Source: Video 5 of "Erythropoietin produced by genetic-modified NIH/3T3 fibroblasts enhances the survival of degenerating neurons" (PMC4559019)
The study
The authors made an NIH/3T3 fibroblast line that overexpresses mouse EPO and tested medium conditioned by it on PC12-INT-EGFP cells, a PC12 line overexpressing an α-internexin-EGFP fusion protein and used as a cell model of neurodegeneration. α-Internexin is a neuronal intermediate filament protein.

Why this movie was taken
It is the vehicle group, given fresh PC12 medium alone, for comparison with cells given conditioned media or recombinant human EPO. Cells had 6 days of nerve growth factor (NGF) to induce neuronal differentiation before treatment. Single panel: bright-field (grey) merged with green fluorescence, which reports the α-internexin-EGFP fusion protein. Live imaging, one image every 20 min for a stated 48 h, played at 10 images/s; the file has about 170 frames, more than 48 h would give at that interval, so the exact span is unsure. No clock or scale bar is visible in the first and last frames.

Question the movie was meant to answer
How do cell shape and the distribution of the green fusion protein behave over time in cells given fresh medium alone?

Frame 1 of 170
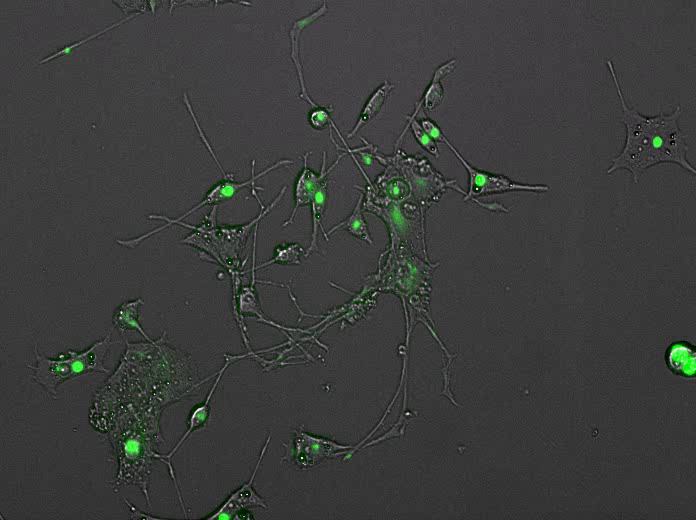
These are PC12 cells, a rat adrenal chromaffin tumour line. NGF acting through the TrkA receptor normally slows their division and drives them to build microtubule- and actin-based neurites, which neuronal intermediate filaments then reinforce. α-Internexin can assemble into filaments by itself and is normally spread through cell body and neurites. In earlier work on PC12 cells of this kind, overexpression first boosted NGF-driven neurite outgrowth, but later brought massive filament accumulation, swollen mitochondria and degenerating neurites, whereas EGFP alone did not aggregate (PMC3428284). The experiment asks how such cells fare in fresh medium without added EPO; whether NGF remains is not stated.

The cells have responded to NGF: many have thin, sometimes branched processes longer than their cell bodies, several reaching neighbours. Yet the fusion protein is already badly distributed. Most cells hold α-internexin-EGFP in one compact mass in the cell body, while their neurites carry almost none, apart from isolated spots. This suggests aggregation beside the nucleus, although the nucleus itself is unmarked. A few large, spread cells show more diffuse signal, so accumulation varies between cells. Several cells contain vacuole-like bodies, possibly a sign of stress. One rounded, refractile, strongly fluorescent body without neurites already holds two bright masses, so it may be a cell finishing division or two cells pressed together, though loose attachment or injury is possible; one frame cannot decide.

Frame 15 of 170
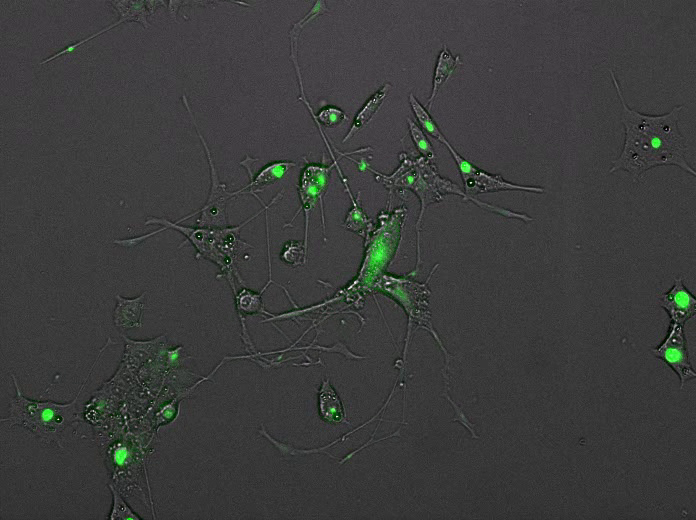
The cells remain alive and motile over roughly 4.7 h (at the stated interval), remodelling their shape while most keep their α-internexin-EGFP packed in compact masses. The rounded cell flagged earlier was not dying: it flattened within a few frames, put out short processes, and drew apart into two bodies, each with one bright mass and still joined by a narrow bridge. This fits two daughters respreading after division, though two attached cells, or a binucleate one, could look similar at first. If it was division, NGF had not stopped every cell cycling.

The large central cell withdrew from its upper neighbour and narrowed, and its diffuse signal brightened. Actomyosin contraction probably thickened the cell and concentrated existing protein, so new synthesis need not be involved. A bipolar cell slid its body toward the large spread cell, while a process beneath the triangular cell lengthened, so neurite growth continues. The masses travel intact with their cell bodies, suggesting stable aggregates rather than protein being redistributed into neurites.

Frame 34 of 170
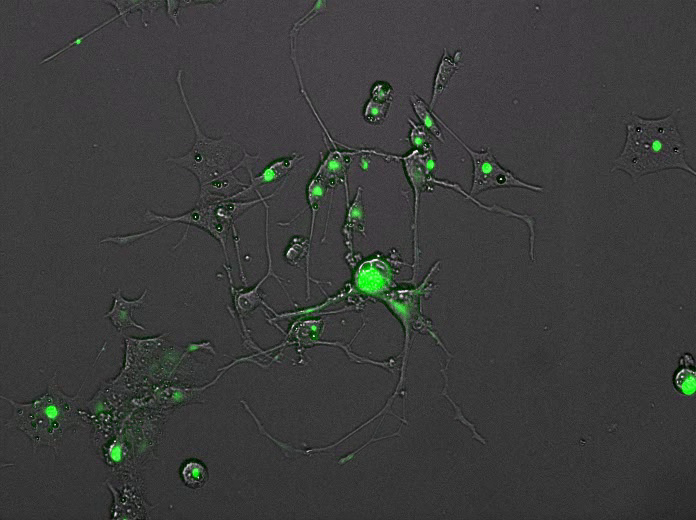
The large central cell has gone from contracting to full rounding. It lost its elongated body over roughly 3 h, leaving beaded strands where it had adhered, and has stayed round for about 3 h more. Its α-internexin-EGFP, formerly diffuse, now fills a dense, bright sphere beneath a clear cap of blebs or vacuoles. Thickening alone could concentrate the signal, so this need not be new aggregation. Mitotic rounding usually lasts about an hour, so lasting detachment, injury or early death seems likelier, but no lysis is visible.

Elsewhere the culture is still active. The blebbing spread cell above drew in its margins into a narrow body and is now joined by a taut process to a neighbour, which suggests contractile tension. A short cell below crawled into the neurite network, keeping its mass. The suspected daughters separated; the one still in view has rounded again. Two small upper cells met and rounded together, so rounding alone does not mean death.

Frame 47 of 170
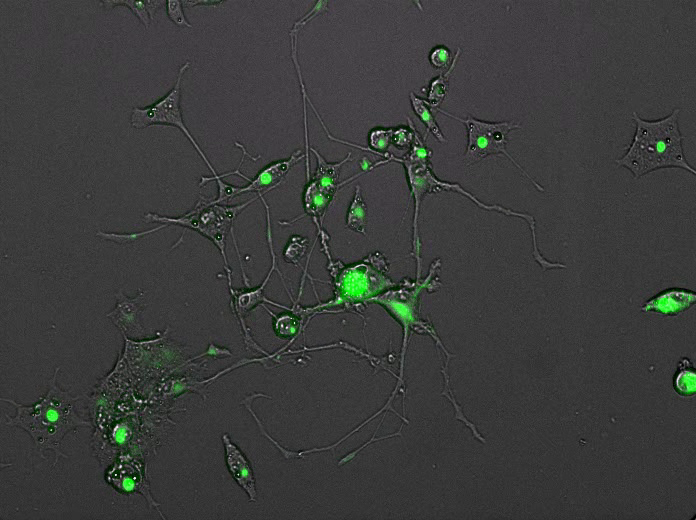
The cells repeatedly round, crawl and respread, and their α-internexin-EGFP masses persist through it, so compact aggregates do not immediately stop the actin-myosin and adhesion cycles behind motility. A separate cell near the bottom, which had come into view already rounded, stayed round for well over 2 h, then flattened into a spindle within 20 min, its mass off-centre. The suspected daughter at the right edge stayed round throughout. A second strongly fluorescent cell, perhaps the other suspected daughter, came in above it over the last hour, and briefly stretched into a spindle. The large central cell has partly loosened from its sphere, broadening toward its lower neighbour while its signal turned granular; this weakens my earlier lean toward injury or early death, though recovery is not certain.

Two neurite-bearing cells pressed into one rounded body, then elongated again with two distinct masses, so the aggregates did not coalesce, though membrane fusion cannot be judged. The paired round cells circled each other while drifting into the cluster.

At upper left, a flat, weakly fluorescent cell abruptly pulled its body along its leading process, leaving a long trailing process, probably by rear contraction. Below the central cell, a small cell shifted away and rounded, while much of the neurite network remained.

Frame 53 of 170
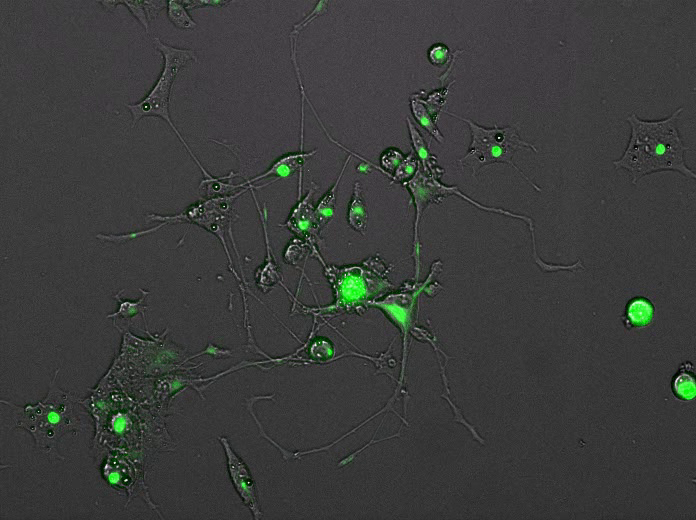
A strongly fluorescent cell at the right edge has switched from an adherent spindle to a sphere within about 20–40 min, then held that shape for over an hour. Its α-internexin-EGFP fills most of the rounded body rather than one compact mass. Loss of adhesion with cortical contraction would do this; the speed also fits mitotic rounding, but no division is visible. Injury remains possible, though the retained signal argues against lysis.

The two cells that had pressed together parted into separate bodies, each with its own mass, which makes membrane fusion unlikely. Nearby, the long rightward neurite kept advancing at its tip, presumably by growth-cone extension, with little fusion protein visible there.

Below the central cell, a rounded cell travelled along the neurite network still carrying its mass, while a weakly fluorescent neighbour compacted and moved upward. The upper-left flat cell stretched away from its trailing process. The central cell's bright sphere persists, so its recovery has stalled.

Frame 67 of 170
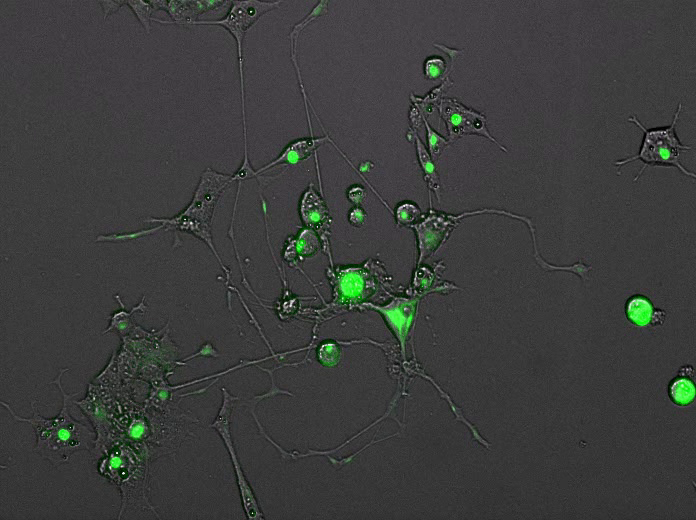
A small spindle cell above the central cell has probably divided, so NGF has not stopped every cell cycling. It rounded up, became a waisted dumbbell within 20 min and was two small round bodies about 40 min after that. At the waist stage the peak of its α-internexin-EGFP fell by half while the total stayed about the same, so the mass dispersed rather than being lost; the bodies then shared it about two to one. Mitotic phosphorylation loosens other intermediate filaments, but this movie cannot show that here.

By contrast, the right-edge sphere has stayed round for nearly 5 h more without dividing, which argues against mitosis and favours detachment or injury, without visible lysis. The central bright sphere has not recovered either.

The two cells that had parted pressed together again and separated with distinct masses; the lower one has now rounded. One of the paired round cells apparently crawled over the spread cell toward the triangular one. The upper-left cell's trailing process let go of the network; a long process later linked the cell to it again. The polygonal right-hand cell abruptly contracted, leaving spiky attachments; adhesion loss or the start of mitotic rounding would look like this.

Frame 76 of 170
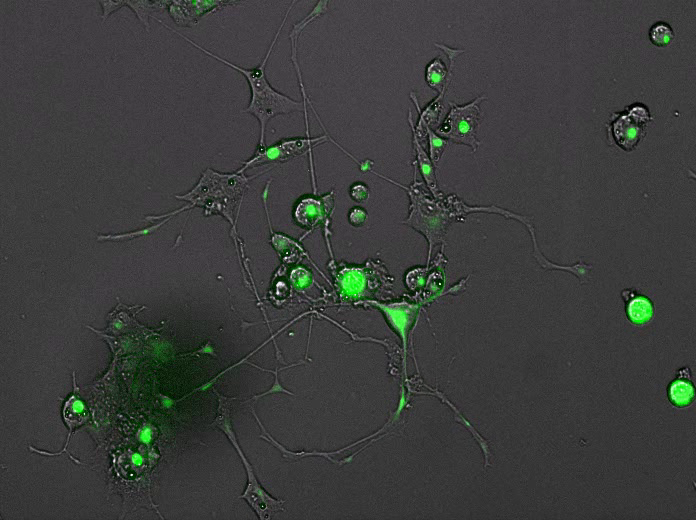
Two more cells have divided, probably, within about an hour of each other. The contracted polygonal cell became fully round within 20 min, then blebbed and drew into two bodies over the next 20–40 min. Its compact α-internexin-EGFP mass kept its brightness and went entirely into one body; the other has no detectable mass. In other cells, aggresomes likewise pass to only one daughter at mitosis (PMC1750924). The two bodies have since pressed together again. Above the cluster, the lower of the two cells that had repeatedly touched also elongated, blebbed and became two bodies. Its mass broke up instead, leaving a weaker, looser patch in each.

A packet of fusion protein has moved out of the triangular cell's body into its lower process, forming a bright patch well beyond the cell apex after about 3 h. Slow filament transport or contraction pushing cytoplasm outward could do this. Protein in cells with diffuse signal can therefore still enter processes, while most compact masses stay in cell bodies.

The rounded cell below the centre joined the cluster, and the neurite it travelled along is now bent up toward that cluster, suggesting traction. The paired round cells reunited beside the triangular cell. The earlier probable daughters stay round, and the bright spheres persist unlysed. Brightening around the lower-left spread cell coincides with a passing out-of-focus shadow.

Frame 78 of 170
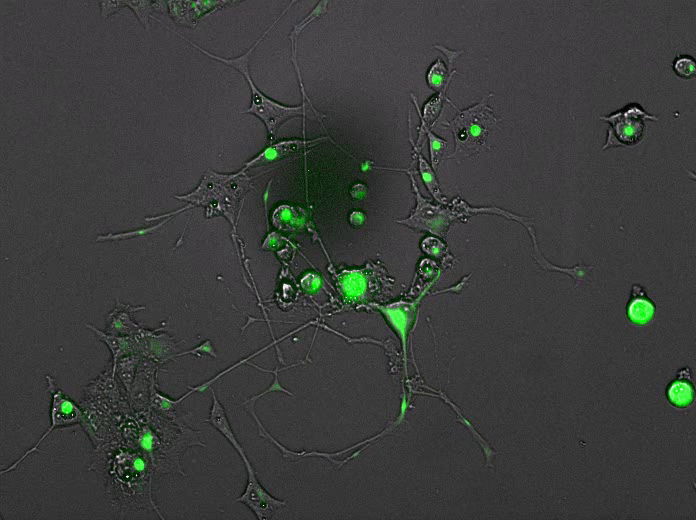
Rounded cells are spreading again within about 40 min. The probable daughters of the right-hand polygonal cell lie pressed together and are pushing out a flat margin and pointed protrusions, probably by actin polymerisation with new adhesion, as cells do when they re-enter interphase. The single bright α-internexin-EGFP mass remains in one rounded body among them. The polygonal cell beside the upper chain of cells also flattened and fanned out fine spikes, keeping its mass.

Other cells keep moving. The cell at the edge of the lower-left group pulled away into a triangle as its process lengthened, and the upper-left cell slid its body further down its leading process. The paired round cells swung from side by side into a stack, climbing from the triangular cell toward the spread cell. Above the cluster, the large round cell now shows a second, weaker patch of fusion protein. One probable daughter of the cluster division had already flattened against it, so overlap is the likeliest source, although a passing shadow blurs the view.

The triangular cell's process keeps its patch, and the bright spheres stay round.

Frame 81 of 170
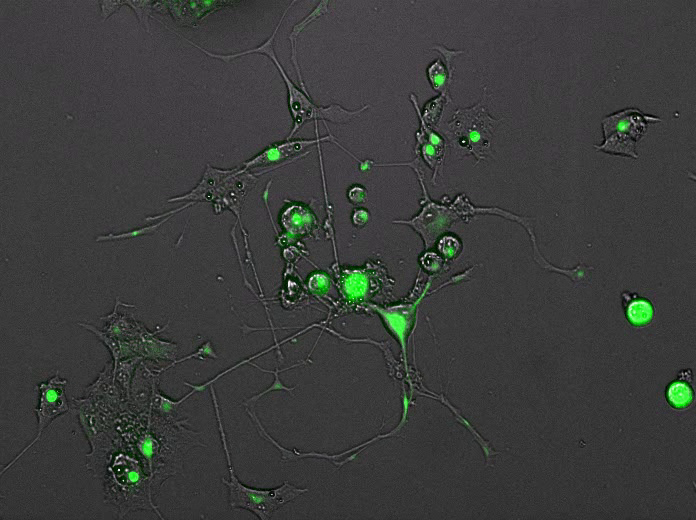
Over about an hour, cells pulled themselves along existing contacts and respread, and the neurites behaved like tensioned cables. The long neurite above the bright central sphere was kinked beside the rounded cluster; within 20 min it came free there and straightened, which suggests stored tension. The upper-left cell hauled its body to that neurite, then fanned out a thin margin beyond it, probably by actin polymerisation. Below, the spindle cell left a long thin process behind as its body collected and flattened at the far end. The right-hand daughters continued to flatten, with a boundary visible between one that holds the bright α-internexin-EGFP mass and a flat part without one.

Two cells in the upper chain pressed together, but their masses stayed distinct. The round cell above the cluster kept its second, weaker patch after the shadow passed, so the patch is real; the other probable daughter of the cluster division also crawled against this cell, so overlapping daughters explain it better than a split mass. The small round cell at the upper-right edge vanished within one interval, probably floating away. Both right-hand bright spheres stayed round, without visible lysis.

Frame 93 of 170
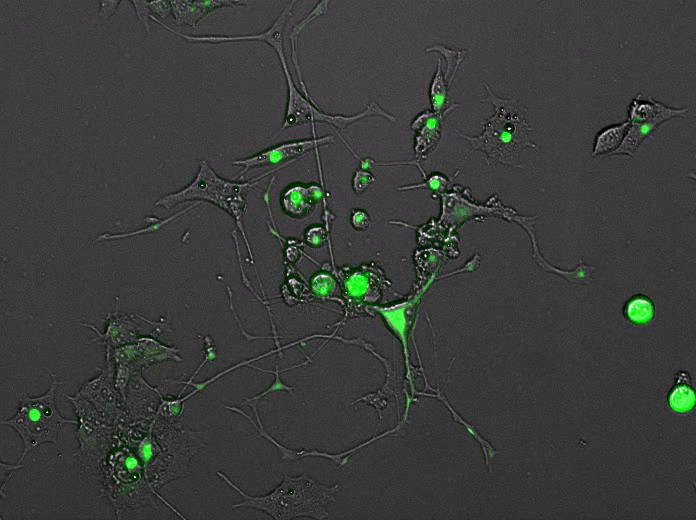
Cells that had pressed together are now separating, which settles some questions about their α-internexin-EGFP. In the upper chain, one cell left over about 1.3 h, crawled down the linking neurite with its mass, then rounded against the diffuse-signal spread cell. Above the cluster, a small cell with its own mass came away from the large round cell while another stayed attached. The extra patches were therefore overlapping neighbours, probably the daughters of the recent cluster division, whose loosened protein has gathered into compact patches again.

On the right, the dividing polygonal cell's progeny drew out into three joined bodies. The left one lacks a mass, a flat one holds the bright mass, and the rounded one has only a weak patch. Uneven inheritance explains the empty body; the third body could be a further daughter or an unnoticed neighbour.

Near the triangular cell, the upper round cell has probably entered mitosis. Its mass dispersed as a narrow band crossed its widened middle, and 20 min later it erupted into blebs, which are common at cytokinesis. Early apoptosis could also bleb. The bottom cell lost its trailing process and flattened as its signal faded, probably through thinning or dispersal. Both right-hand spheres persist.

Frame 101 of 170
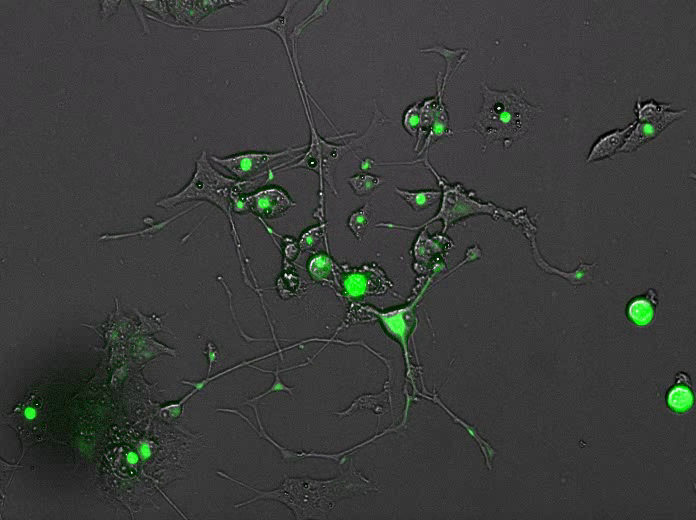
The blebbing cell near the triangular cell has almost certainly divided. Its blebs resolved within about an hour into two smooth round bodies, which then separated and began flattening against their neighbours. In other cells, such blebbing is common as the actomyosin cortex contracts during cytokinesis. Neither body holds a large α-internexin-EGFP mass; one regained a weak patch and the other has almost none, so the dispersed protein was again shared unevenly.

Respreading dominates elsewhere. The two probable daughters of the small spindle cell, round for hours, put out pointed protrusions, and the cell rounded against the diffuse-signal spread cell drew out into a spindle. The large round cell above the cluster moved with its small partner toward the left-hand spread cell and flattened, so its rounding was reversible too. All of them kept their masses.

The upper-left cell hauled its body further down its process. The upper pair pressed together again without merging masses. Both right-hand spheres remain round; the upper one again bears the small granular cap it has shown on and off for hours, perhaps blebbing or attached debris.

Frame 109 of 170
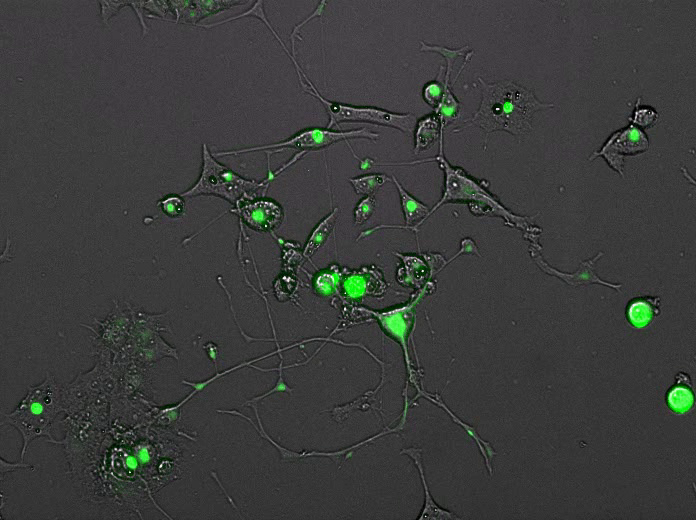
Tension and traction are again rearranging the network. The upper-left cell pulled its body off the vertical process anchored in the central cluster. Between roughly 1.7 and 2.3 h that link gave way: the cell swung into a long spindle reaching the upper chain, while a stump lay collapsed on the cluster. Failed adhesion or breakage, followed by elastic and actomyosin recoil, would explain this speed. The bright round cluster cell then shifted against the central sphere, whose α-internexin-EGFP stayed dense.

Aggregates still travel with their cells. A small cell apparently crossed the left-hand spread cell in under 2 h and rounded beyond it, keeping its mass. Near the triangular cell, a round body without a bright mass, possibly one of the probable daughters, crawled to the diffuse-signal spread cell.

The upper pair partly separated with distinct masses, revealing a third body lacking one. The bottom cell narrowed and drew out a long process as it moved away. Both right-hand spheres remain round and unlysed.

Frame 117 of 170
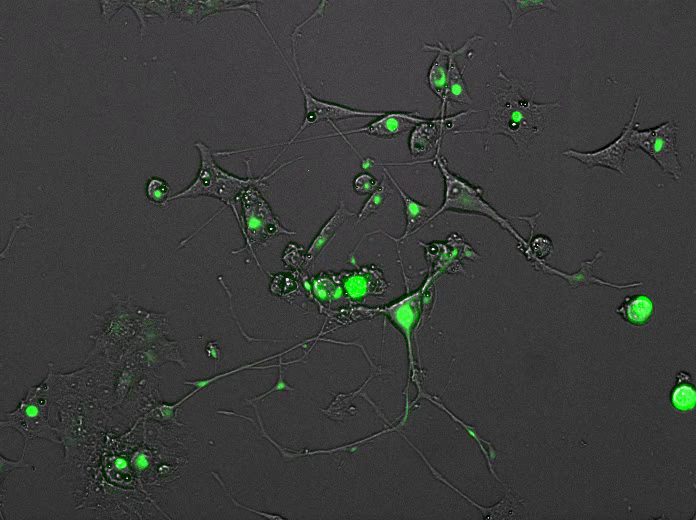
Cells are mostly respreading and separating, with their α-internexin-EGFP masses intact. On the right, the rounded body flattened down within 20 min beside the mass-bearing cell and is no longer distinct. Two broad cells now stand apart there, only one carrying a bright mass. Since a dividing cell gave rise to this group, this best fits one-sided inheritance of the aggregate, with the cell lacking it spreading just as well; the rounded body's origin and fate stay unclear. The upper pair slid side by side with distinct masses, and the large round cell above the cluster flattened again.

Near the triangular cell, fusion protein now continues along its lengthened upper process into several bright patches at the tip. This again suggests export from the cell body, but a vacuole-bearing neighbour overlaps there. In the bright round cluster cell, signal shifted into separate peripheral patches; its mass may have been displaced or fragmented, or a small patch arriving along a neurite may have joined it.

A body without a bright mass crawled along the diffuse-signal cell's process, flattened, then rounded within 20 min. Both right-hand spheres persist; the upper one's cap moved to the opposite side, suggesting rolling on weak adhesion.

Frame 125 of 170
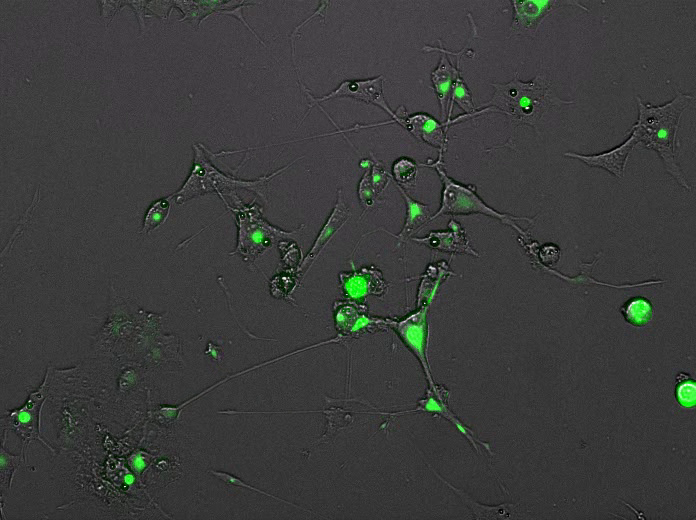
The triangular cell is pulling in its neurite network, and the α-internexin-EGFP already exported is drawn back with it. Its lower process held its branches until about 1.7 h; within the next 40 min the curved left branch snapped nearly straight, probably by failed adhesion and actomyosin tension. Fusion protein appeared as a compact patch at the branch point, so contraction probably gathered thinly spread protein, though fresh outflow from the cell body could contribute.

On the long leftward neurite, a distant patch disappeared within about 40 min as another appeared where the neurite meets the round cluster cell, then settled between that cell and the triangular one. This favours patches arriving along the neurite over fragmentation of the cell's own mass.

The vacuole-bearing neighbour separated with weak patches of its own, yet the upper process keeps a rod-like streak, confirming export there. In the upper chain, the cell without a bright mass rounded and dropped away. The bright spheres persist.

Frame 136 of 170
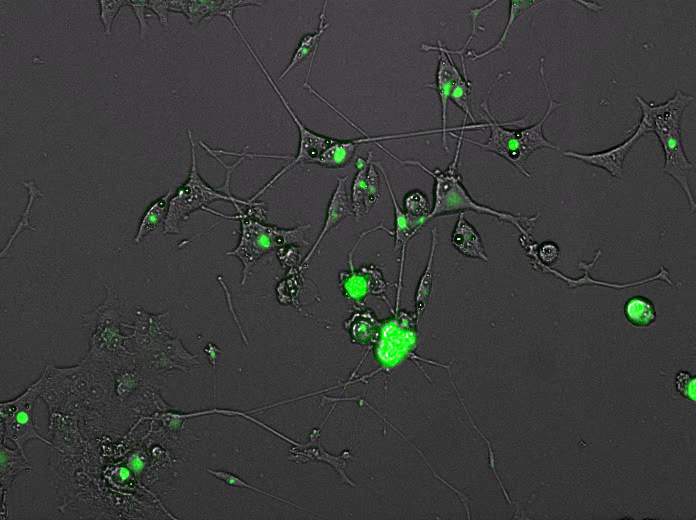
The triangular cell has collapsed, completing the retraction that began earlier. It hauled in its lower process within about 40 min, bringing the exported α-internexin-EGFP with it, and by 1 h had become a blebbing, rounded body, leaving thin strands behind. The patch beside the round cluster cell went in at the same time, so it probably lay in a process of the triangular cell, although overlap prevents certainty. Adhesion loss and actomyosin contraction would explain this phase. After staying compact for about 2 h, the cell suddenly enlarged: within the last 20 min its brightly fluorescent area nearly tripled and turned textured. The image had been close to saturation, so the brighter total can come from protein spreading out, not from new protein. Swelling through failing volume control, perhaps early necrosis, fits this speed better than respreading, since no adhesive margin or process formed. The protein is still retained, so lysis has not happened yet.

Nearby, a round cell pressed a neighbour's fusion protein into a crescent, which later resolved into a main mass and smaller patch, so some accumulations are deformable. The upper-chain cell crawled leftward to its partner, its mass intact.

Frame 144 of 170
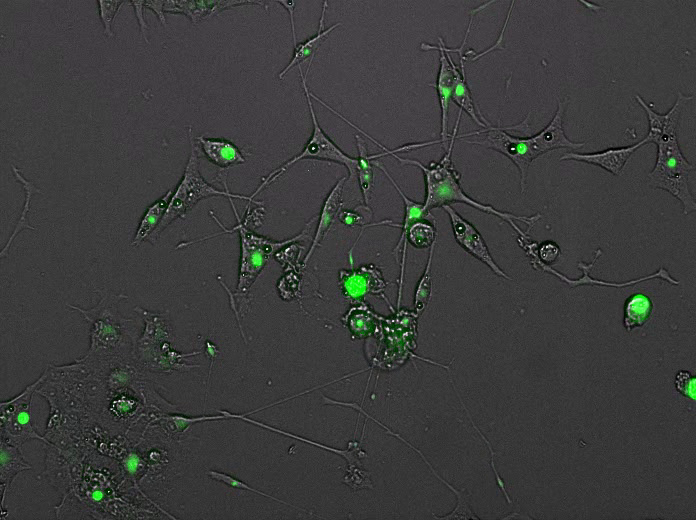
The triangular cell has died by lysis, the end of the swelling seen earlier. Its bright, textured α-internexin-EGFP fell by about a third within 20 min and by about 70% within 40 min, leaving a granular remnant and a pale, balloon-like membrane. A neighbouring bright sphere kept its brightness to within a few per cent, so bleaching or focus cannot explain the loss; membrane rupture letting protein escape fits best. Swelling came before the loss, as in necrotic or osmotic rupture, and the body did not break into the small fragments of typical apoptosis. Most of the protein must have been mobile enough to leave, while faint speckles remain, perhaps trapped or insoluble. The movie cannot say whether overexpression caused the death.

Other cells keep moving with their masses. The upper-chain cell slid past its partner and, after about 2.3 h on a thinning link, pulled free leftward. The round cell near the diffuse-signal cell moved off, and the neighbour's accumulation became compact again, supporting deformability. A small cell that dropped from its spindle partner has shrunk around its mass, possibly under stress. The central and upper right-hand bright spheres persist.

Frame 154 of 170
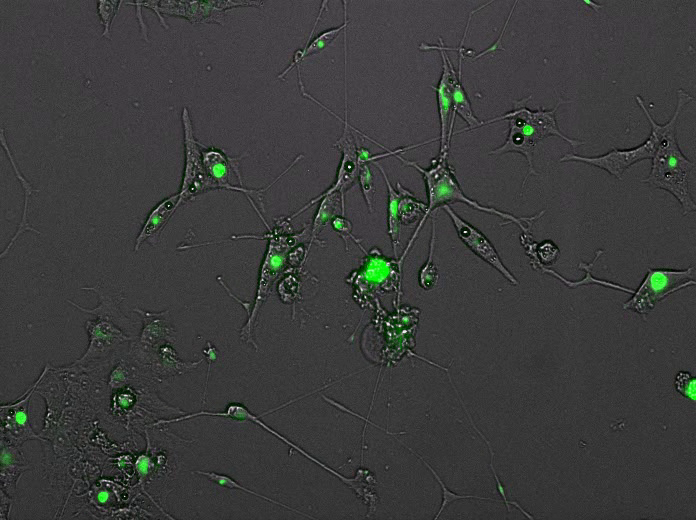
The upper right-hand sphere has respread after staying round for about 33 h at the stated interval, so my leaning toward lasting detachment or injury was wrong. It first moved against the tip of the nearby neurite, then within about 40 min flattened into a polygon with pointed processes. Contact probably gave it an adhesive foothold for actin-driven spreading. Its α-internexin-EGFP is now one large mass in the flat cell, so even a heavy load did not prevent recovery. The lower sphere has drifted mostly out of view, so its fate cannot be judged.

The central sphere drew in its fluorescent upper process by about 2 h, then shifted toward the network above. The round cluster cell was drawn with it, away from the lysed cell, probably by traction. The lysed cell still holds its faint speckles, supporting a trapped or insoluble fraction.

Beside the diffuse-signal cell, a neighbour's compact mass stretched as its cell elongated, again showing deformability. A spindle cell lost its cluster attachment within 40 min and recoiled into a small round body on its remaining process.

